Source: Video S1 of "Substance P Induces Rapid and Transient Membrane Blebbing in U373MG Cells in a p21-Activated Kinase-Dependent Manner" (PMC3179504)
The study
The authors add substance P (SP), a neuropeptide, to cultured human U373MG astrocytoma cells, which naturally carry its receptor NK1R, and use inhibitors to test which signalling steps any change in cell shape needs.

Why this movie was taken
It compares live cells given SP alone or after pretreatment with one inhibitor. Transmitted-light greyscale, described in the text as phase contrast; no fluorescent marker. Six panels, labelled in the frames. Top, left to right: SP alone; U73122 (phospholipase C inhibitor); Y27632 (ROCK inhibitor). Bottom, left to right: aprepitant (NK1R antagonist); C3 transferase (Rho inhibitor); ML-9 (myosin light chain kinase inhibitor). The bottom-left corner of the movie reads "No SP" at first, then "SP (100 nM)" with a clock, apparently min:s, which reads 04:30 in the last frame. Frame interval and scale are not given; there is no scale bar.

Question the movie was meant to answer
Does the outline or surface of the cells change after SP is added, when and for how long, and does this differ between the six panels?

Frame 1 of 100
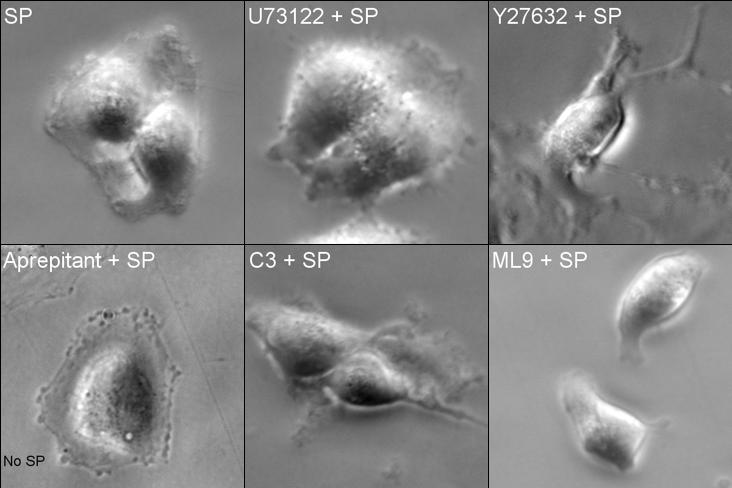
These astrocytoma cells are at rest before SP, attached and spread, with their shape set by a balance between adhesion, the actin cortex beneath the membrane, and myosin II pulling on that cortex. SP binds NK1R, a G-protein-coupled receptor. In other work NK1R signals through Gq to phospholipase C and calcium, and it can also engage Rho through G12/13. Rho activates ROCK, which raises myosin light chain phosphorylation, while calcium does so through MLCK. Strong contraction can raise internal pressure and push membrane off the cortex as blebs, so each inhibitor tests one step on the way from receptor to contraction.

The cells in the SP-alone and U73122 panels have thick, granular bodies with thin, uneven skirts and no large rounded bulges. The aprepitant cell spreads a broad lamella around its body, but small knobs already bead its margin; these may be ruffles, adhesion tips or small blebs, so they must count as baseline. Thin processes extend from the Y27632 and C3 cells, probably because weakened Rho–ROCK tension lets tails persist, though untreated cells may also make them. The ML-9 cells are compact and tapered, with smooth outlines. Since starting shapes differ, each panel is best compared with itself.

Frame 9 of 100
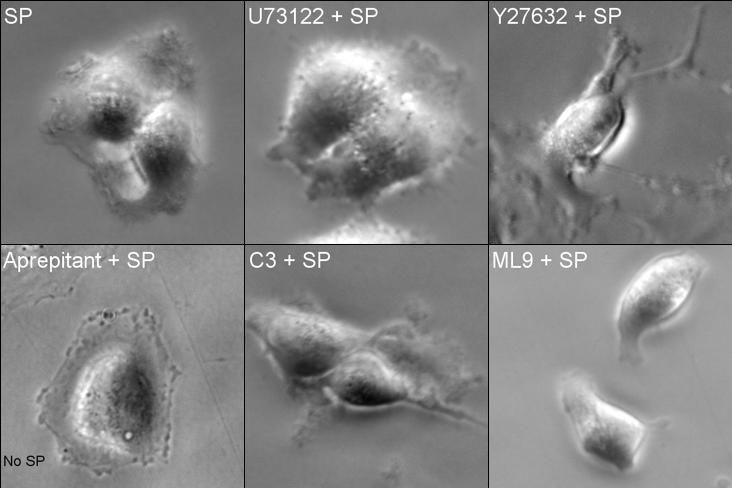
The astrocytoma cells still have no SP, so what moves here is the resting activity of their edges. In the SP-alone panel, the upper-left cell raises short parallel ridges on the thin skirt beside its body, which then start to break up, and the group's lower margin becomes more diffuse, while the thick bodies and the contact between the cells keep their shape. This looks like ordinary ruffling, in which actin polymerises under the membrane and folds it upward, although a slight focus shift could add to the softer margin. No rounded bulge swells from any body, so cortical contraction is probably not strong enough to tear membrane away.

The aprepitant cell's margin stays knobbly, with only small changes in individual knobs and no retraction of the lamella, which supports treating them as baseline. The other four panels hold their outlines, processes included, but the U73122 panel repeats images and offers only four distinct views before SP, so its resting state is thinly sampled. Slow ruffling is therefore the background for the SP-alone cells, and only larger or faster changes after the addition should be credited to SP.

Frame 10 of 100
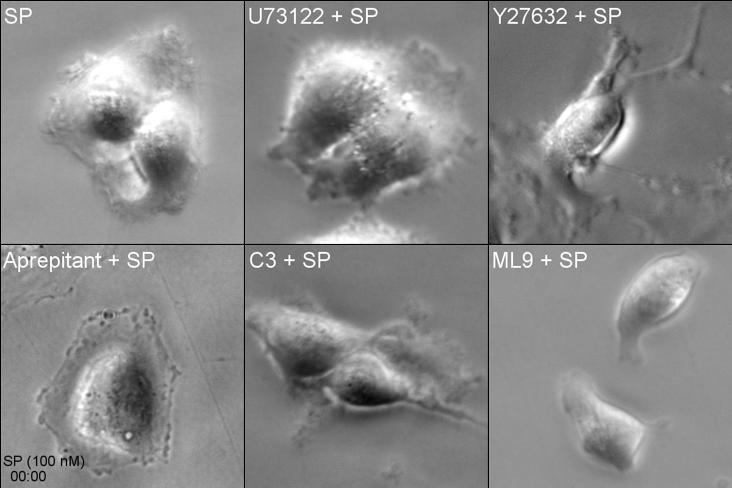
SP has just reached the astrocytoma cells, with the clock at 00:00, and the only new structure is in the U73122 panel, where a small round bead stands out on the thin lower-left margin. It was at most a faint thickening in the last image before SP. It could be a first bleb, if SP reached these cells slightly before the shared clock suggests, or a spontaneous one; a single bead cannot decide.

The SP-alone cells keep their thick bodies, their mutual contact and the ruffled skirt seen before, and no rounded bulge rises from them. Their bodies look brighter, but so does the empty background around them, so this is a change in illumination rather than cells rounding up.

A lag is expected: in other cells, Gq-coupled receptors raise calcium within seconds, but myosin must then be phosphorylated and build tension before the surface deforms. The aprepitant cell's marginal knobs and the Y27632 and C3 processes also persist, and the ML-9 cells stay tapered. This frame is a sound zero point for every panel except perhaps U73122.

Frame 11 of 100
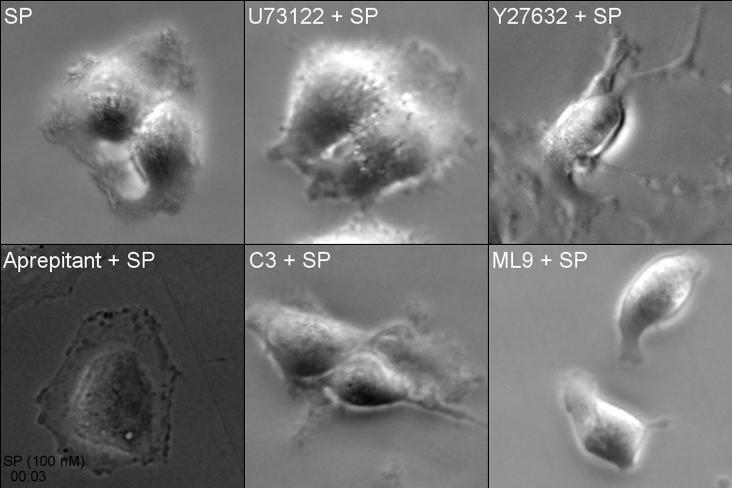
Three seconds into SP, the U73122 cells are the only ones visibly changing: the bead on their thin lower-left margin has widened into a short row of round swellings, as a bleb grows when pressure pushes membrane off the cortex. The rest of their outline is unchanged, so this is local and could still be spontaneous.

The SP-alone cells keep their outline and mutual contact. The ridges on the upper-left cell's skirt are breaking into an irregular patch, which continues the ruffling that was under way before SP. The aprepitant cell's body loses its contrast, but the empty background darkens with it while the marginal knobs and lamella edge stay in place, so this is illumination rather than flattening.

Receptor binding and the first calcium release could already be under way, since in other cells they take seconds, but neither would show without a label. The unchanged Y27632, C3, ML-9 and aprepitant cells cannot yet be credited to the drugs, because the SP-alone cells have not responded either. If the frames before SP were also about three seconds apart, the baseline covers under half a minute, too short to rule out slower spontaneous changes.

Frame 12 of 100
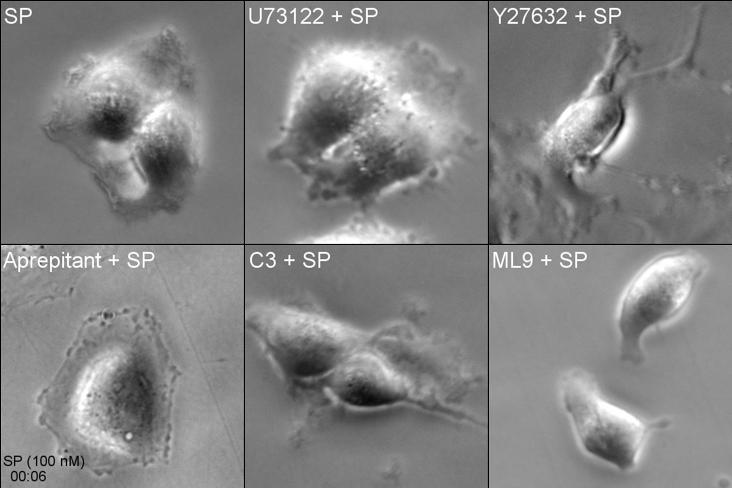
The U73122 cells are now blebbing six seconds into SP. A round bulge stands out on their lower-right margin, where nothing was visible three seconds earlier, and the swellings on the lower-left margin have become distinct beads. Such abrupt, rounded growth at two separate sites fits pressure pushing membrane off a weakened cortex. If the drug had blocked phospholipase C, the first blebs would not need that enzyme, but the drug's action is not visible here.

The SP-alone cells still hold their shape: the thick bodies and mutual contact remain, the lower skirt margin is only slightly crisper, and no bleb rises from it. Differences in how fast SP mixed into each dish, or in how tense the cells were beforehand, could explain why the treated cells appear to start first.

The aprepitant cell's body regains strong shading, but its lamella edge, marginal knobs and a bright granule in the body stay in place while the empty background brightens too, which supports a lighting change rather than a change in thickness. The Y27632, C3 and ML-9 cells are unchanged, but with the SP-alone cells also unchanged their inhibitors cannot yet be judged.

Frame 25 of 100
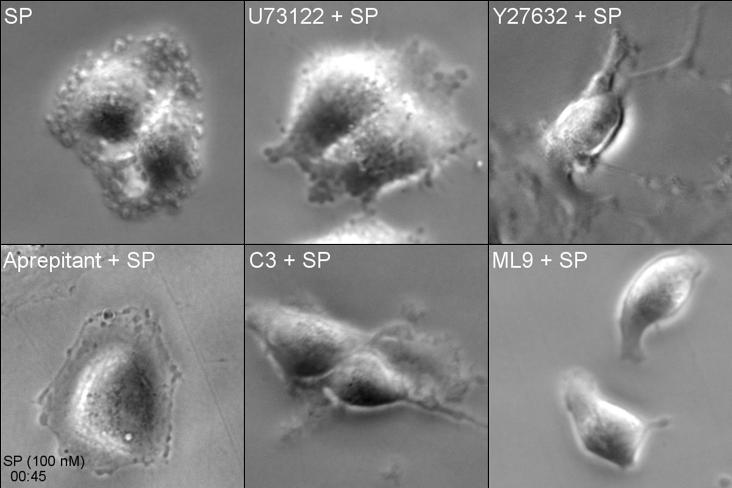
The SP-alone cells have begun to bleb. Small rounded bumps appear along the margin by about 12 s, are unmistakable by 18 s, and by 45 s crowd the skirts of the whole group and break up the pale area between the cells. At the fastest point, around 20 s, their surface changes about twice as quickly as before SP, yet the footprint barely changes, so this is membrane bulging rather than wholesale retraction. Probably myosin tension in the cortex raises pressure, and fluid pushes membrane outward where the cortex tears or detaches. Such rapid, rounded swellings fit this better than the earlier ruffling.

The U73122 cells keep blebbing at scattered sites. Their first two marginal blebs shrink away by about 30 s, while the left tip rounds into a knob from 15–18 s and round lobes swell on the thin upper-right skirt by 45 s. Their blebs are fewer but they did not start later than in the SP-alone cells. If the drug blocked phospholipase C, that enzyme is not strictly required, which would fit a G12/13–Rho route.

The aprepitant, Y27632, C3 and ML-9 cells keep their outlines, consistent with a need for NK1R, Rho–ROCK and MLCK, although their differing starting shapes and the single field per treatment limit that conclusion.

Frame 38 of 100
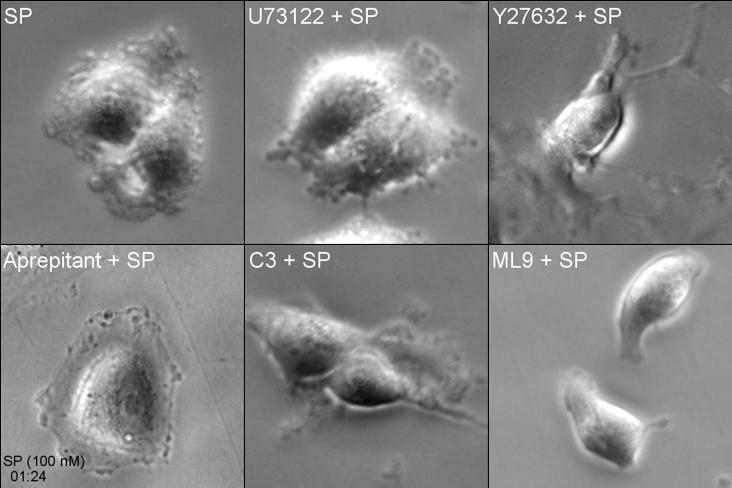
The U73122 cells now bleb over more of their edge. Around one minute after SP, the knob at their left tip breaks into a cluster of small spheres, and by 01:24 similar beads line the lower margin, the right tip and the thin upper-right skirt. The outline also starts to draw in slightly, so some contraction may accompany the bulging, while the thick bodies stay in place. Local pressure release at many weak points in the cortex would explain the spread. Because these cells were already blebbing within seconds, what differs from the SP-alone cells is a slower build-up rather than a late start; phospholipase C might help the response to spread, but slower mixing or differences between cells could also explain it.

The SP-alone cells are still blebbing, but the crowded beads on the upper-left cell become finer and less distinct, while one broader round bleb swells from the lower-left margin from about 01:18. Some blebs are probably retracting as actin and myosin rebuild a cortex beneath them, although softer focus could contribute.

The Y27632, C3, ML-9 and aprepitant cells still form no crop of new blebs at 01:24, which makes a mere short delay less likely there.

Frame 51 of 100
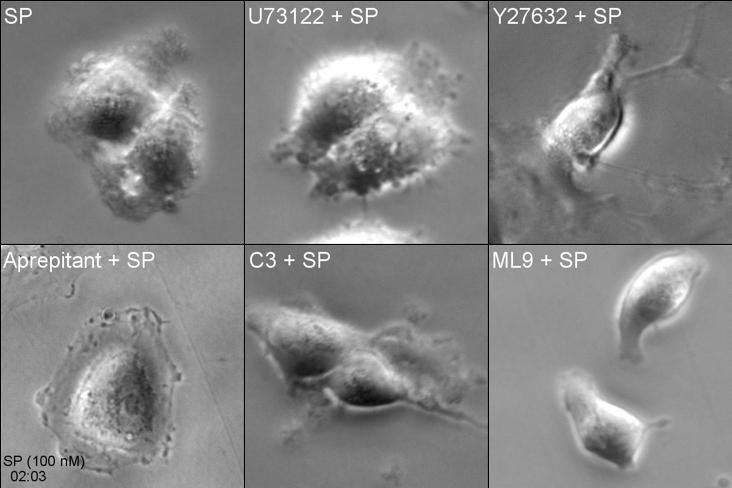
The SP-alone cells are losing their fine beads but have not stopped blebbing. Between 01:24 and 02:03 the separate beads along their margins become sparser and the skirts finer and hazier, yet two or three large round blebs swell on the lower skirt between about 01:42 and 01:57. Fewer, larger blebs suggest that most of the cortex is re-anchored to the membrane while a few weak sites remain. The notch between the upper cell and its right-hand neighbour, which had been filling with fewer beads, looks open, with short ridges at the neighbour's corner; it sharpens in a single step at 01:42 together with a focus jump, so local retraction is possible but its speed is not.

The U73122 cells are still blebbing about two minutes after SP, as fast as before. Blebs on the bodies and lower margin look coarser, a large one swells on the right-hand cell's body, and beads on the upper-right skirt fade. Their left side and upper edge are also drawing inward, which the SP-alone group shows much less, so contraction here pulls on the whole edge as well as raising blebs.

The aprepitant cell ruffles along one end of its lamella and one corner knob becomes rounder, but these are slow, isolated changes. The Y27632, C3 and ML-9 cells stay free of new blebs, strengthening the case for a block over a delay.

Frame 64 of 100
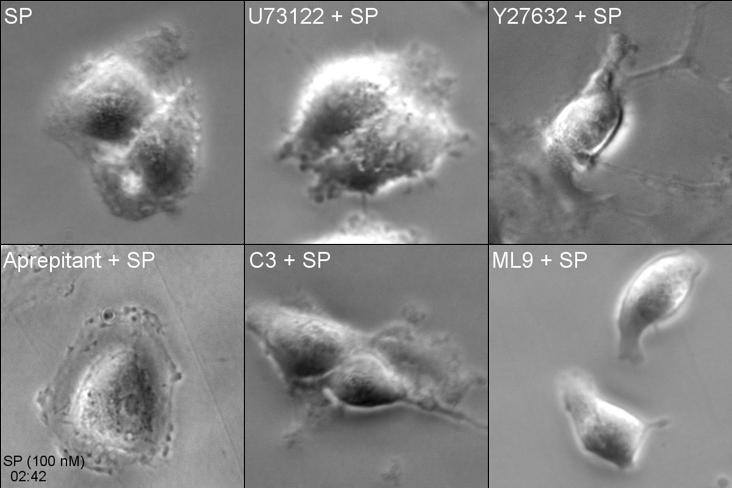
The U73122 cells are still blebbing at an undiminished pace; only the sites change. A large round bleb on the right-hand cell's body, there at 02:15, fades by about 02:30, and the lower-right margin becomes smoother by 02:42. Meanwhile beads persist at the left tip and lower-left margin, and round blebs become clearer on the neighbour at the panel's lower edge. This fits myosin pulling a rebuilt cortex inward at some places while membrane detaches at others. The cells' left side continues to draw in.

The SP-alone cells are calming. Their surface now changes about as slowly as before SP, the upper cell's body is smoother, and small beads remain mainly on the right-hand cell's outer margin. One large round bleb still swells at the lower-left margin at about 02:09 and is withdrawn by about 02:35, so a single late cycle lasts roughly 25 s. If SP is still in the dish, receptor desensitisation or falling Rho activity could explain the quieting, but neither is visible here, and softer focus exaggerates it.

The Y27632, C3 and ML-9 cells still form no blebs, and the aprepitant cell shows only its slow edge ruffling. By 02:42, they have outlasted the peak of the SP-alone response without joining it.

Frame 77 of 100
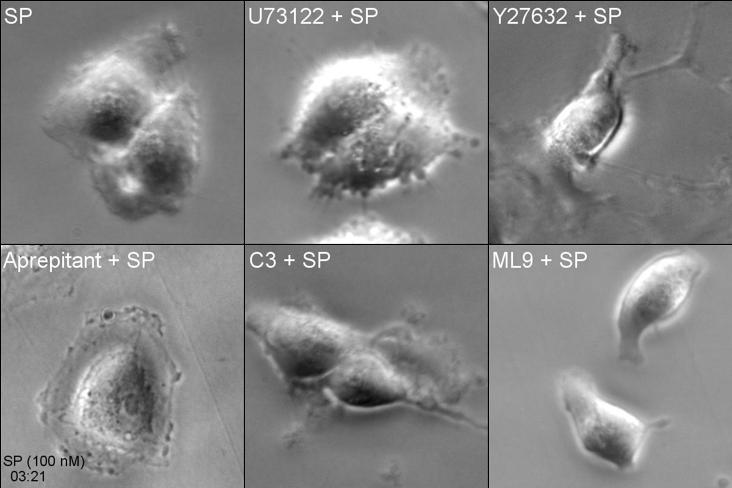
The U73122 cells are still blebbing more than three minutes after SP. On the lower-right margin, which had smoothed out after earlier blebs, new round spheres bud from about 03:00; the clearest appear at 03:09 and 03:18. A round bleb also swells at the right tip from 03:09 and persists at 03:21. The lower-left cluster meanwhile becomes finer, and the cells' outline is now roughly a tenth smaller than before SP, mostly because the left side has drawn in. Margins that calmed can therefore bleb again, probably wherever cortex tension once more exceeds local membrane attachment.

The SP-alone cells continue to recover. Beads on the right-hand cell's outer margin become fewer and fainter, and the upper cell's left skirt regains a smoother edge. This suggests that a rebuilt cortex holds the membrane again, though the panel is also losing focus, which adds to the smoothness. They settle sooner than the U73122 cells, but one field each does not establish a drug effect.

The Y27632, C3 and ML-9 cells still form no blebs, and the aprepitant cell's edge changes only slowly.

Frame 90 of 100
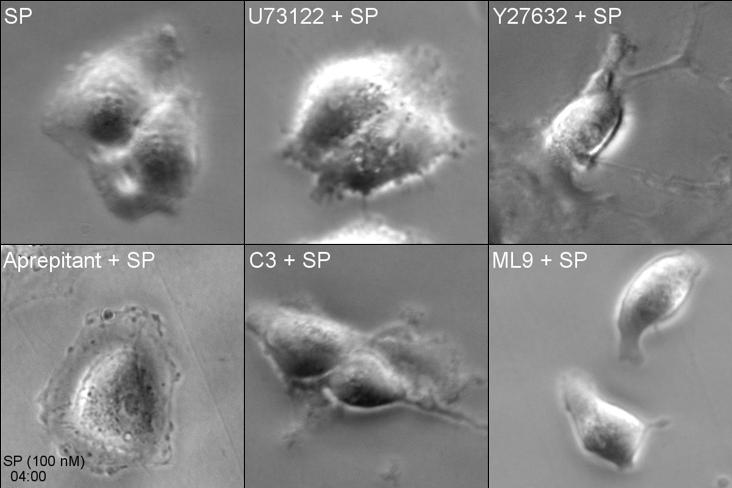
The U73122 cells are now pulling in many of their late blebs. The two spheres that were clearest on the lower-right margin fade between about 03:33 and 03:45, and the large bleb at the right tip shrinks from 03:30 and gives way to smaller beads. Each lasted about 20–25 s, much like the first blebs after SP. In other cells a cortex reassembles under the bleb and draws it back over about 1–2 min (PMC4632591), so the cycle here is probably the same but faster. A few small beads still come and go on that margin, the lower-left cluster becomes more compact, and small spheres remain on the body and at both tips. The surface now changes more slowly than a minute ago, so the response is fading but not over.

The SP-alone cells keep a largely continuous margin with no new crop of blebs, but two small round bumps emerge on the upper cell's outer edge from about 03:39 and persist at 04:00. They are probably residual blebs, although the panel is drifting out of focus and they could be ruffles seen blurred.

The Y27632, C3 and ML-9 cells still form no blebs at four minutes, and the aprepitant cell's edge changes only slowly.

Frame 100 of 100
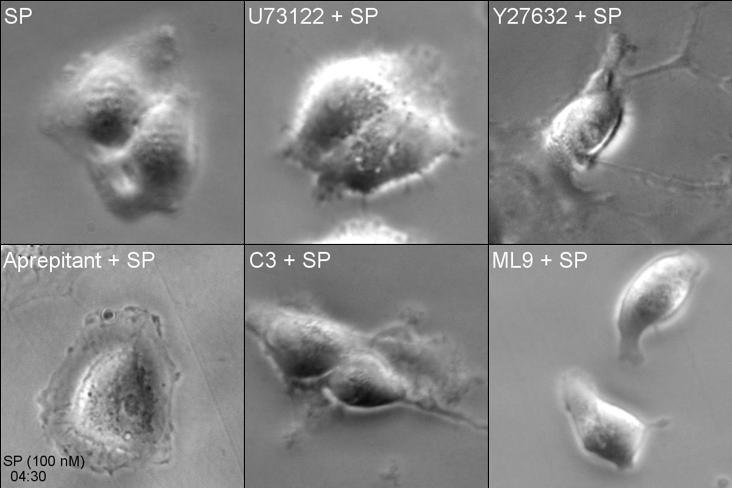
The U73122 cells keep winding down but have not returned to rest by 04:30. Their lower-right margin stays smooth where the late blebs were withdrawn, and the lower-left cluster and tip beads become fewer and softer. Small spheres persist on the body, and beads remain on the neighbour below. The cells end with their left side drawn in and an outline roughly a tenth smaller than before SP. Cortex repair now probably outpaces new detachment, but some contraction has lasted.

The SP-alone cells hold a mostly continuous margin with two small round bumps on the upper cell's edge, and their footprint and contact are largely kept, although the panel is out of focus by now. SP therefore triggered a transient wave of blebbing in this group, starting within about 12 s and mostly over in two to three minutes, rather than lasting rounding.

The aprepitant, Y27632, C3 and ML-9 cells never joined in, which supports an NK1R–Rho–ROCK–myosin route, with phospholipase C dispensable if U73122 worked. Work on another cell line carrying NK1R also found that a ROCK inhibitor blocks SP-induced blebbing (PMC3443220). Single fields, differing starting shapes and possible off-target drug effects keep this provisional.

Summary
In U373MG cells, shape reflects a balance between myosin pulling on the actin cortex and the attachment of cortex to membrane. SP probably tips it by activating myosin through NK1R and Rho–ROCK, so that pressure pushes membrane out where the cortex tears or detaches. The SP-alone cells only ruffle before SP and show no change at 3–6 s. They bud small blebs by about 12 s, crowd their margins with them by 45 s, then make fewer, larger blebs up to about 02:35 as they calm. Their footprint and contact are largely kept, so this is surface blebbing rather than rounding up, and a rebuilt cortex probably draws the membrane back. The U73122 cells start at least as early, with round blebs by 00:00–00:06, and go on longer. They bud blebs again after 03:00, still carry a few at 04:30, and draw in their outline by roughly a tenth. The Y27632, C3, ML-9 and aprepitant cells form no wave of blebs. Calcium, Rho activity and myosin phosphorylation were not visible.

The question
Yes: SP changes the cell surface, and the panels differ. Frames 1–12 show no blebbing in the SP-alone cells, frame 25 shows it established, and frames 51–64 show decline, so the wave starts by about 12 s and is mostly over in two to three minutes. The U73122 cells bleb from frames 10–12 through frame 100, spreading more slowly and lasting longer. The other four panels do not join in through frame 100. The movie answers clearly for these cells but only partly for the pathway. It has one field per treatment, unmatched starting shapes, a short baseline (only four distinct images for U73122), and no inhibitor-only, vehicle or drug-activity controls. Focus drift also softens the late SP-alone margins. The time course need not be typical: another U373MG cell given SP alone in this study's Video S4 pulled in its tail within about 20 s and still carried beads at 04:39.

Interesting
1. The SP-alone blebbing fades here, apparently with SP still present, yet persists in the Video S4 cell. NK1R desensitisation, falling Rho activity or cortical adaptation could explain the fading, and cells may differ in any of these. I am fairly confident of the decline in this field but not its cause. A second SP dose, with and without washout, and a live RhoA sensor in many cells could separate these.

2. The U73122 cells bleb early, for longer, and contract. Individual blebs last about 20–25 s, and one margin smooths and then blebs again. This argues against phospholipase C being needed to start the response, if the drug worked. In another cell line with NK1R, blocking the calcium rise did not reduce SP-induced shedding of microparticles, which depends on blebbing (PMC3443220). The drug's specificity has been questioned because it carries a reactive maleimide group (PMC1888687). Lost phospholipase C activity might prolong blebbing through PIP2 and membrane–cortex attachment, but that is a guess from one field. Many matched cells, the inactive analogue U73343, calcium imaging and a PIP2 probe would test it.

3. The blocked cells are not wholly static. The aprepitant cell ruffles along one end, one corner knob grows rounder by about two minutes and then shrinks, and beads along another edge become fewer. This could be NK1R-independent edge remodelling, as before SP. The Y27632 cell's branched process keeps its width, and its changed look goes with focus drift in that panel. My confidence in the aprepitant change is moderate; longer drug-only recordings with labelled actin and membrane would decide its cause.

